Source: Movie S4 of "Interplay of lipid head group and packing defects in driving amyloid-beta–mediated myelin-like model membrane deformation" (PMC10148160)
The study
The authors add the human peptide amyloid-beta 40, pre-seeded with oligomers, to cell-free model membranes of different lipid composition, and follow its binding, its aggregation and the state of the membrane over 24 h. No cells are filmed.

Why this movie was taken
It belongs to a set of FRAP (fluorescence recovery after photobleaching) recordings on three membrane compositions, at 12 h and 24 h of incubation. This one is listed as DOPC/BSM/cholesterol (4:4:2 in the paper) at 24 h. The sample is a giant unilamellar vesicle viewed at its equatorial plane by confocal microscopy. Green is amyloid-beta 40 (2.5 µM) doped with 10% HiLyte Fluor 488-labelled peptide; the lipid label, rhodamine-PE, is not apparent in the supplied frames. Single panel; the white circle marks the region of interest for bleaching (nominal radius 2.2 to 2.4 µm). The methods give a 30 s bleach at full laser power, with imaging at low power before and after. Frame interval and scale bar are not given.

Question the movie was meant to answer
Is the membrane-bound peptide mobile or immobile on this membrane after 24 h, judged by what happens to the green signal in the circle?

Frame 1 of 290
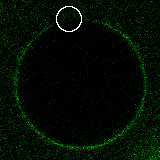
The system is a cell-free lipid vesicle, about 23 µm across judging by the circle, whose bilayer of DOPC, sphingomyelin and cholesterol has been exposed to pre-seeded amyloid-beta 40 for 24 h. In other work, the peptide adsorbs from solution onto such membranes, where it can stay mobile or assemble into oligomers and fibrils. Mixtures like this can also separate into ordered and disordered lipid domains, which may bind peptide unequally. FRAP tests mobility: bleached peptide that diffuses or exchanges with the solution is replaced by fluorescent peptide, whereas peptide locked in an aggregate leaves a lasting gap.

Labelled peptide now coats much of the membrane as a thin, grainy rim without large clumps. Dim signal outside shows peptide still in solution, free or as small assemblies, while the dark lumen indicates that the bilayer still largely excludes it at this sensitivity.

The coat is strongest opposite the circle and nearly absent inside it and on the adjoining membrane. The recording therefore probably starts after the bleach, with the gap exceeding the circle because of stray bleaching or some lateral exchange during the 30 s exposure. Sparse binding there, perhaps on a lipid domain, is an alternative that one frame cannot exclude. Mobility is still undetermined.

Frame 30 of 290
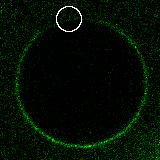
Membrane-bound peptide has barely begun to refill the gap. No continuous rim is seen inside the circle, where the membrane signal averages only about a tenth of the opposite coat over this interval, and the flanking coat still fades gradually toward it, if anything a little fainter on the two edges nearest the circle. Dissolved peptide is present in the part of the circle outside the vesicle at the level of the surrounding solution, so labelled molecules are available next to the bare stretch.

The clearest change is elsewhere: the coat as a whole brightens by about 30%, most of all opposite the circle, while the solution does not. The vesicle's radius and the thickness of the rim stay the same, so a focus change is not the obvious cause. Further binding or exchange with the solution could do this, as could recovery of dye that scattered bleaching light had darkened reversibly.

Peptide held in aggregates would explain the lasting gap, and so would slow mobility observed too early. The gradual edges fit stray bleaching, but also mixing during the exposure. Without a frame interval or a pre-bleach view, mobility remains undetermined.

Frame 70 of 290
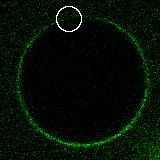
Some of the membrane-bound peptide now appears to be mobile or exchangeable: fluorescent coat has moved closer to the circle on both flanks, and the membrane inside it, though still showing only faint specks to the eye, averages about a sixth of the opposite coat, up from about a tenth. The flanks fluctuate from moment to moment, so the gain is modest.

Lateral diffusion of labelled monomers or small oligomers along the bilayer would refill the gap from its edges. The dim stretch does look narrower, but its edges are graded, and the gain is about equal across edges and centre. Even binding from solution would also lift the edges into view first, so the two routes cannot be told apart here. Vesicle rotation would advance one flank while pulling back the other, and so does not easily explain both.

Slow, partial mobility or exchange fits better than a locked coat. The whole coat, including the far side, brightens by roughly a further tenth, slower than before; that is compatible with continued binding, since lateral spreading alone should dim the far side slightly. One bright grain recurs at nearly the same place there without growing.

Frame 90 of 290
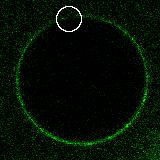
Labelled peptide continues to refill the membrane beside the circle, but now clearly from one flank only. The coat on one side has advanced until its faint leading edge meets the circle, and it was already there midway through the interval. The opposite flank stays patchy without a measurable change. Inside the circle the membrane still carries only scattered specks, on average about a fifth of the opposite coat; it fell slightly midway and rose at the end, a change near the noise.

Movement of mobile peptide along the bilayer remains possible, with exchange from solution as an equal candidate. A one-sided gain could also come from rotation carrying coated membrane in from one side. Against rotation, the centre of the dim stretch has stayed at the same place on the vesicle since the start, and a bright grain on the far coat recurs at nearly one position. The grain may be a small, slow-moving peptide cluster, though it shows no lasting growth. Slow, partial mobility is still favoured, but the gain within the circle itself is small.

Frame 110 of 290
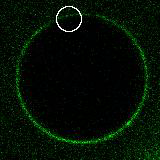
Labelled peptide on the membrane inside the circle is now dense enough to show as a faint, broken rim. It is visible midway through the interval and still present at the end, so it is more than flicker, and it continues a slow rise that was hidden in the noise before; it reaches about a quarter of the far coat. The flank that had lagged has also gained signal, leaving a dim stretch just beside the circle; the one-sided refilling I described earlier was therefore probably partly fluctuation.

Mobile peptide spreading from the neighbouring coat could supply this, and so could binding from solution; the weak signal does not separate them. Rotation is less likely, because the bright grain on the far coat and the centre of the dim stretch both stay nearly in place on the vesicle. That grain may be a slow cluster among more mobile peptide. Recovery is slow and so far partial, which argues against a fully immobile coat.

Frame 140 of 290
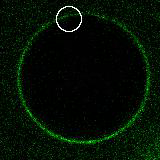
Labelled peptide on the bleached membrane now forms a thin, nearly continuous rim across the circle, where before it was broken. The gain is not steady: the rim was faint and diffuse midway through the interval and sharpened only at the end, when it reached a little over a third of the far coat. Signal noise is large enough to account for part of that last step, but the signal's return in the same place supports slow, partial recovery by mobile monomers or small oligomers, by binding from solution, or by both.

The vesicle drifted sideways by only a few tenths of a micrometre, too little to carry unbleached coat into the circle. The bright grain that I used as a landmark is not distinguishable in this interval, so it cannot serve as one here. The dim stretch itself is the better marker: its centre has moved by no more than about a micrometre around the vesicle since the start, so rotation within the imaged plane is not filling the gap. Without a pre-bleach level, the mobile fraction cannot be estimated.

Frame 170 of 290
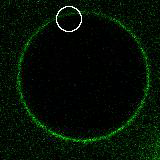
Fluorescent peptide appears to join the membrane in the circle to the coat on both flanks, with a thin, faint rim running across the region, but its amount has not measurably grown. The rim weakened early in the interval before returning to about a third of the far coat, and the stretches just outside the circle are no brighter overall than before. The system has thus held what it gained. Compared with the start, the sharp deficit has become a gentle one: the dim stretch was almost empty and now carries about half as much signal as the coat around it. That fits mobile peptide spreading slowly along the bilayer, but exchange from solution fits equally well, since the dim stretch has grown shallower without clearly widening.

A bright spot appeared on the far-side coat, about a micrometre from where the earlier grain lay, and was gone by the end. It may be a peptide cluster that crossed the focal plane or briefly docked, so it is not evidence of a growing aggregate. Recovery remains incomplete relative to the far coat, though that comparison assumes even coating before the bleach.

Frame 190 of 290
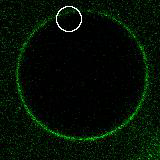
Peptide on the bleached membrane holds its level. The rim inside the circle strengthened midway and at the end looks patchy, yet its total signal has not fallen; it stays near two fifths of the opposite coat. Only a short stretch just beside the circle on one side looks dimmer, by about as much as this weak signal usually fluctuates, so peptide leaving the bilayer is not indicated. The vesicle again shifted by a few tenths of a micrometre.

The membrane in the circle now carries far more labelled peptide than at the start, when it had almost none, so part of the coat is probably mobile or exchangeable and replacement is slow. This interval is too short and noisy to tell a pause from a plateau. The opposite coat stays clearly brighter and forms no large, lasting clump. A slow or immobile fraction, perhaps oligomeric, would fit this contrast, but so would incomplete recovery or a membrane that bound peptide unevenly before the bleach.

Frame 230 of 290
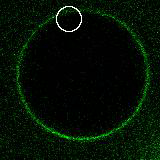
Peptide on the bleached membrane has reached no higher level over this interval: the faint, broken rim in the circle dipped midway and returned to between a third and two fifths of the opposite coat. The stretch that had dimmed beside the circle has refilled, and coat now reaches the circle on both flanks. The vesicle shifted by only a few tenths of a micrometre at most.

This looks like a pause, but it does not show that most of the coat is locked. Since the start, the contrast between the bleached stretch and the opposite coat has shrunk considerably, because the circle began with almost none of that signal. Exchange or diffusion is therefore slow, and recovery may simply be unfinished. Peptide held in oligomers or larger assemblies could slow it, although none is resolved and no lasting clump grows.

The solution is brighter only beyond one side of the far coat, probably from an out-of-focus object; beyond its other side it matches the solution near the circle. General uneven illumination therefore explains little of the far coat's excess, whereas uneven binding before the bleach still could.

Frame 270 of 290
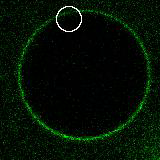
Peptide on the bleached membrane has increased again. Taking the circle and the dim stretch beside it together, the signal steps up by about a third or more partway through the interval and largely stays there, at nearly half of the opposite coat. Inside the circle alone, the rim strengthened, faded and returned as a thin line, so the gain there is less certain; the coat just beside it on one side gained most. The vesicle shifted by a few tenths of a micrometre without a lasting change in rim thickness, so focus is an unlikely cause.

The pause described before was therefore not a final plateau, and the gradient toward the opposite coat, which itself stays steady, continues to flatten. That weakens the case for a large immobile fraction and favours slow mobility or exchange.

On the opposite coat, one slightly brighter stretch recurs at nearly the same place throughout the interval without becoming a lasting clump. That argues against much rotation of the vesicle over this period and would fit locally dense, slow-moving peptide, perhaps oligomers. Uneven coating before the bleach remains possible, so the mobile fraction stays unmeasured.

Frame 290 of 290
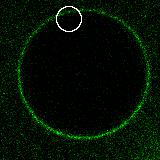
Labelled peptide persists on the bleached membrane at the end of the recording, but with no clear gain over this interval. A faint, grainy rim crosses the circle throughout and meets coat on both flanks, where the first frame showed almost none; it now carries roughly two fifths to half of the opposite coat's signal. Some membrane-associated peptide is therefore probably mobile or exchangeable, most likely monomers or small oligomers diffusing slowly along the bilayer, binding from solution, or both.

The opposite coat remains brighter, but that alone does not prove an immobile fraction: unfinished recovery or uneven initial binding could leave the same contrast. The bright stretch I took as dense, slow peptide was strongest at the start of the interval and no longer stands out at the end, so it is weak evidence for a cluster. No lasting clump has grown, and the lumen stays dark. The movie supports slow, partial recovery, but not a measured mobile fraction.

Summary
Labelled amyloid-beta 40 binds the outside of this lipid vesicle, probably from solution, and forms a thin coat while the lumen stays dark. Bleaching destroys fluorescence without removing peptide, so mobile or exchangeable peptide can refill the dark stretch, whereas locked peptide cannot. No frame interval is given; the recording holds 30 distinct images, nearly all held for about ten frames. At frame 1 the membrane in the circle had almost no signal, about 4% of the opposite coat, probably just after bleaching. It rose slowly to about 17% by frame 70 and 26% at frame 110, when a broken rim became visible, then 34 to 40% at frames 140 to 190. It paused to about frame 240 and ended near 40 to 50%. Meanwhile the coat as a whole brightened by about two thirds, nearly half of that by frame 30, although the solution rose by only about a tenth. Small shifts of the vesicle accumulated to about 1.8 µm, mostly outward through the circle.

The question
Partly answered: at least part of the membrane-bound peptide is mobile or exchangeable at 24 h, slowly and incompletely within this recording. Following the membrane itself is essential, because the total signal in the fixed circle hardly changes: drift replaces solution with dark lumen and would hide the recovery. Rim thickness and radius stay constant, so sharper focus does not explain the gain, and the centre of the gap stays in place on the vesicle, which argues against rolling in the imaged plane. In the companion recordings, the myelin-like membrane at 24 h refills to the level of its opposite coat by about frame 90, the PIP2-containing membrane at 24 h reaches only about a third, and this lipid mixture at 12 h about half. Frame intervals and pre-bleach levels are missing, so neither a mobile fraction nor a diffusion coefficient follows.

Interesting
First, the initial gap is about 10 µm wide at half depth with graded edges, against a circle under 5 µm. Diffusion and binding during bleaching are known to alter FRAP recovery, and diffusion smears the bleached region (PMC6451077), so mobility may be underestimated. Confidence is low, as stray bleaching fits too. Shorter bleaches and a fixed, immobile control would separate these.

Second, the gap became shallower without clearly widening, and the far coat brightened rather than dimmed. Lateral diffusion alone predicts the opposite of both, so exchange with or binding from solution may contribute substantially; reversible darkening of the dye is an alternative. Confidence is low to moderate. Washing out dissolved peptide before bleaching would test it.

Third, the coat stays thin, with no large lasting clump, although the peptide was pre-seeded and incubated for 24 h; small oligomers would be invisible. The far coat remains brightest, yet the solution is brighter only beyond one side of it, so uneven binding or unfinished recovery is likelier than uneven illumination. Confidence is moderate for this vesicle only. Pre-bleach images, a lipid-domain marker and a fibril dye across many vesicles would decide.

